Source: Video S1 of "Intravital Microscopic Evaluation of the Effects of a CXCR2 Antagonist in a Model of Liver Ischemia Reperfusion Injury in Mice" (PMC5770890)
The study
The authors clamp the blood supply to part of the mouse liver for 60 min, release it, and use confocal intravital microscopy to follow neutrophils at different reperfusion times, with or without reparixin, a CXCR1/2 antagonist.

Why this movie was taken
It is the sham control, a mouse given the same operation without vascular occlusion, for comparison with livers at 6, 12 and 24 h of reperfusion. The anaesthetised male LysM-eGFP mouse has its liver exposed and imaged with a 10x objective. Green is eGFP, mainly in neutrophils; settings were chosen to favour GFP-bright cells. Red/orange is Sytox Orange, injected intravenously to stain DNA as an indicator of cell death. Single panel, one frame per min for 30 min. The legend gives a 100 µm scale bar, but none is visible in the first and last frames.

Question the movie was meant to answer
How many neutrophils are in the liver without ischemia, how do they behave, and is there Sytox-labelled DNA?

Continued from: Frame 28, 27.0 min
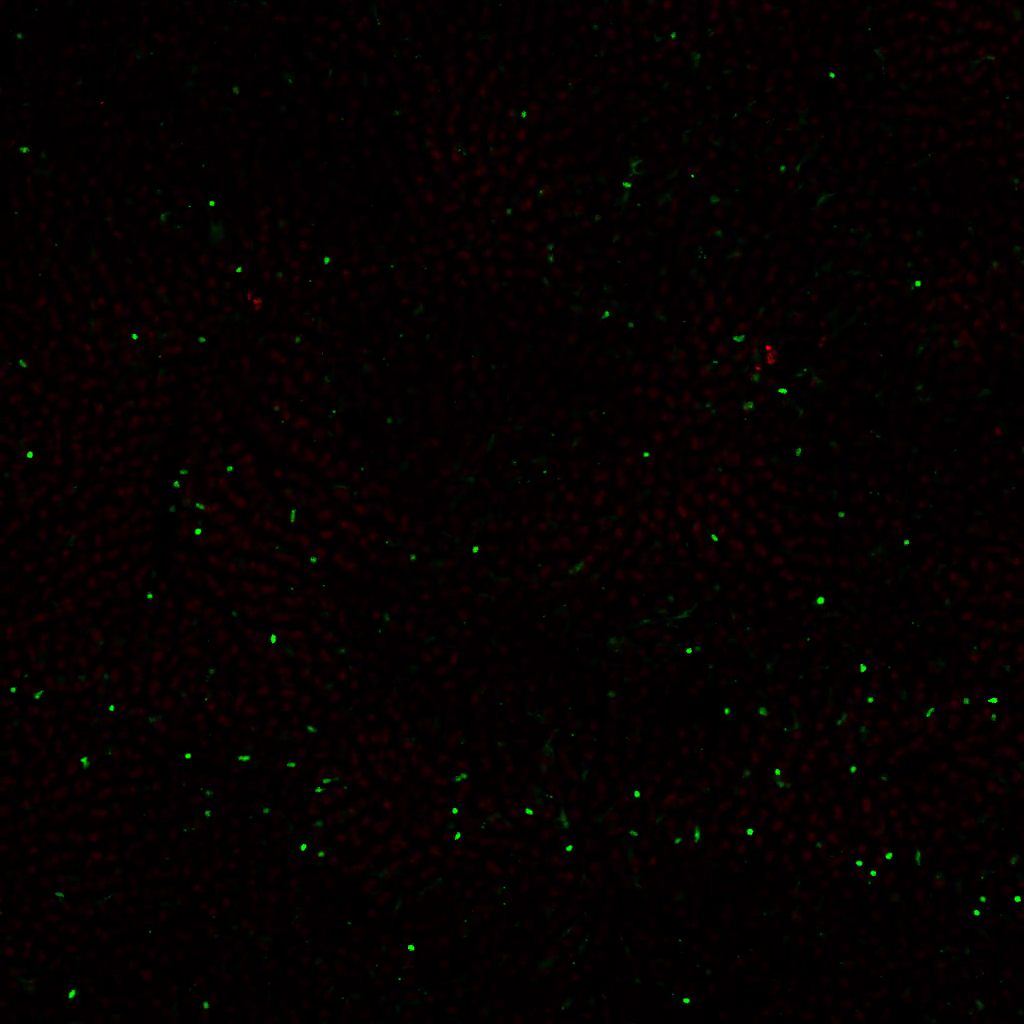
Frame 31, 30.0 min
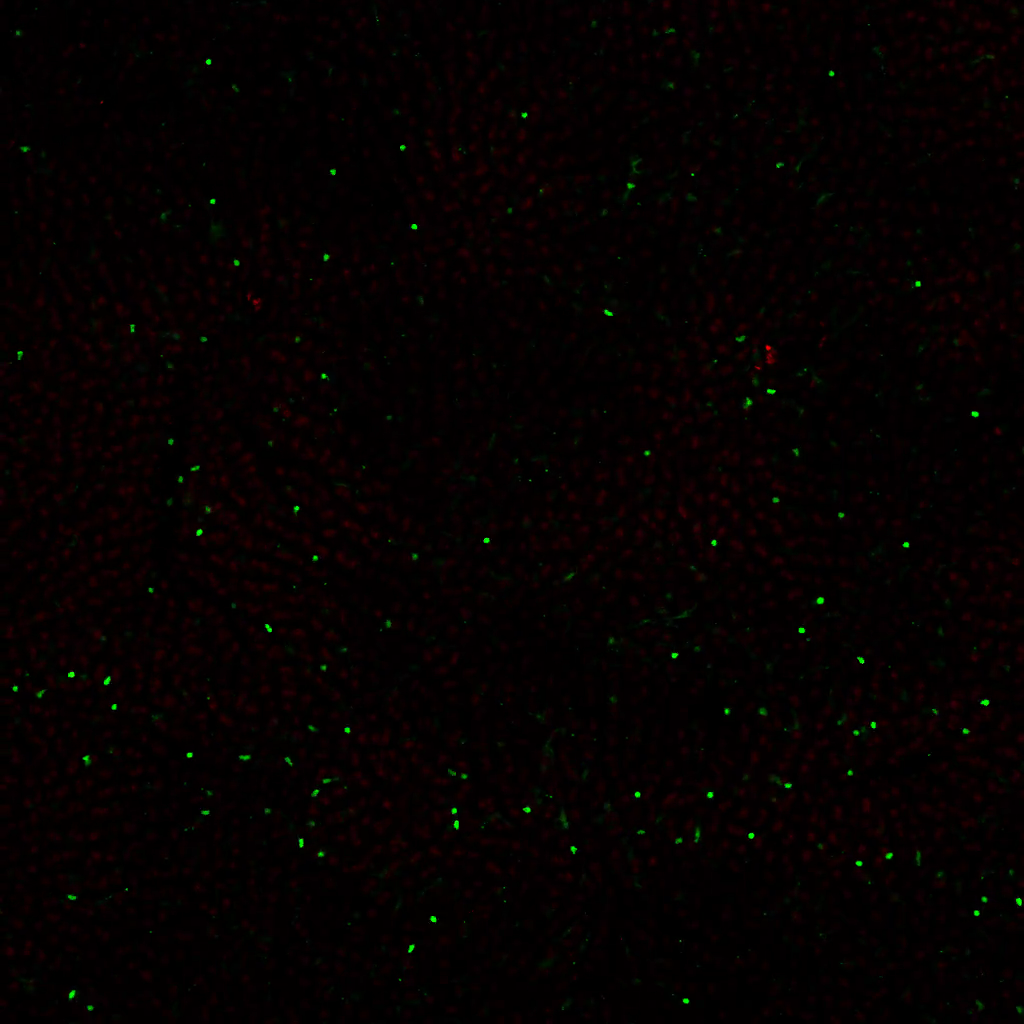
The sham liver ends with neutrophils still pausing, crawling and leaving without swarming, but with more bright cells than before. They rise from nearly 80 at 27 min to nearly 90 at 30 min. On the right, one moves about two cell widths by 28 min, then stops. The neutrophil beside the dim, probable macrophage slips past it by 29 min and stops just beyond, so that contact was brief. In the lower right, one of three closely spaced cells is gone by 28 min while its neighbours stay.

The neutrophil near the larger Sytox patch creeps steadily sideways for more than a cell width but gets barely closer. It ends about where it started at 0 min, having crept out and back, so its approach was probably incidental. Neither patch spreads.

Along the vein, another cell settles from 28 min, leaving about six. In the lower-left parenchyma, two newcomers come to rest near three residents, one only at 30 min. Others, scattered across several lobules, also appear only at 30 min. Similar arrivals often left within minutes, but the movie ends too soon to tell. Surgery and exposure alone thus leave sparse, mobile, slowly increasing neutrophils and rare intense Sytox foci, a baseline for judging reperfused livers.

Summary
In the liver, neutrophils travel through narrow sinusoids, where they can pause, adhere, crawl or let go again. This sham liver kept its blood supply and showed all of these behaviours without swarming. From 0 to 8 min, some GFP-bright cells stayed lodged, others appeared for only a minute, and a few crept about a cell width. Along a probable small vein, cells rose from two or three at the start to about seven at 23 min, and five or six remained at 30 min; one held from 10 min to the end. Elsewhere, short-lived groups formed and dissolved, and neighbouring cells moved at different speeds and in different directions. One neutrophil near a Sytox patch crept several cell widths away until about 20 min, then returned.

Bright cells rise from about 50 at 0 to 5 min to 60–70 by 8 to 26 min and nearly 90 at 30 min. About 27 of the final cells were first seen dim and brightened, so a focus change may explain part of it, but cells bright throughout did not brighten overall. Arrivals therefore probably exceeded departures. Strong Sytox signal stayed confined to a few foci. One became distinct at 9 min and persisted, an existing patch brightened, and the initial small spots faded. The weak row-ordered background rose by roughly 40–60% in every region.

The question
The movie answers this partly. Without ischemia, dozens of bright GFP cells, mostly single, are scattered over several lobules (0, 15 and 30 min). They pause, crawl and leave; about a third of those bright at 0 min can be followed to 30 min, whereas most newcomers are seen for only a minute or a few. Intense Sytox-labelled DNA is present but rare, in two persistent patches and a few small spots (0, 15, 23 and 30 min), with no spreading focus.

Density cannot be given without a visible scale. Dim LysM-positive cells may be monocytes or macrophages, and one frame per minute misses fast-flowing cells. The companion 6 and 24 h movies are crowded with GFP cells and have larger Sytox patches, but comparing single animals, with display settings that cannot be checked, does not measure the effect of ischemia. The slow rise also means the baseline is not strictly flat.

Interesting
1. Neutrophil numbers rise gradually, including along a vein. Surgery, exposure or illumination may cause mild recruitment. Confidence is moderate, because focus may have shifted. Longer z-stacks in several shams, with varied laser dose and with or without reparixin, would test this.

2. Neighbouring neutrophils differ in hold. In the lower-right trio, two cells keep their places for 30 min while the third slowly moves away. The difference is clear, but its cause is not: adhesion strength, sinusoid width or local flow could each explain it. In other work, neutrophils in liver sinusoids adhere through CD44 or Mac-1, depending on the stimulus (PMC4330908). Labelling the sinusoids and blocking CD44 or integrins, with faster imaging, would separate them.

3. Sytox signals are not all alike. The spot beside a lower neutrophil fades by 8 min and is lost by 15 min while that neutrophil stays visible, two patches elsewhere persist without swarming, and the dotted background, about one dot per hepatocyte, slowly brightens. These could mean DNA clearance, bleaching, focus changes, or slow dye entry into hepatocyte nuclei; confidence is low. In acetaminophen-injured livers, Sytox-stained hepatocytes mark lost membrane integrity (PMC6115735). Z-stacks with and without dye, plus neutrophil elastase and citrullinated histone labels and DNase, would distinguish autofluorescence, leaky cells, traps and clearance.

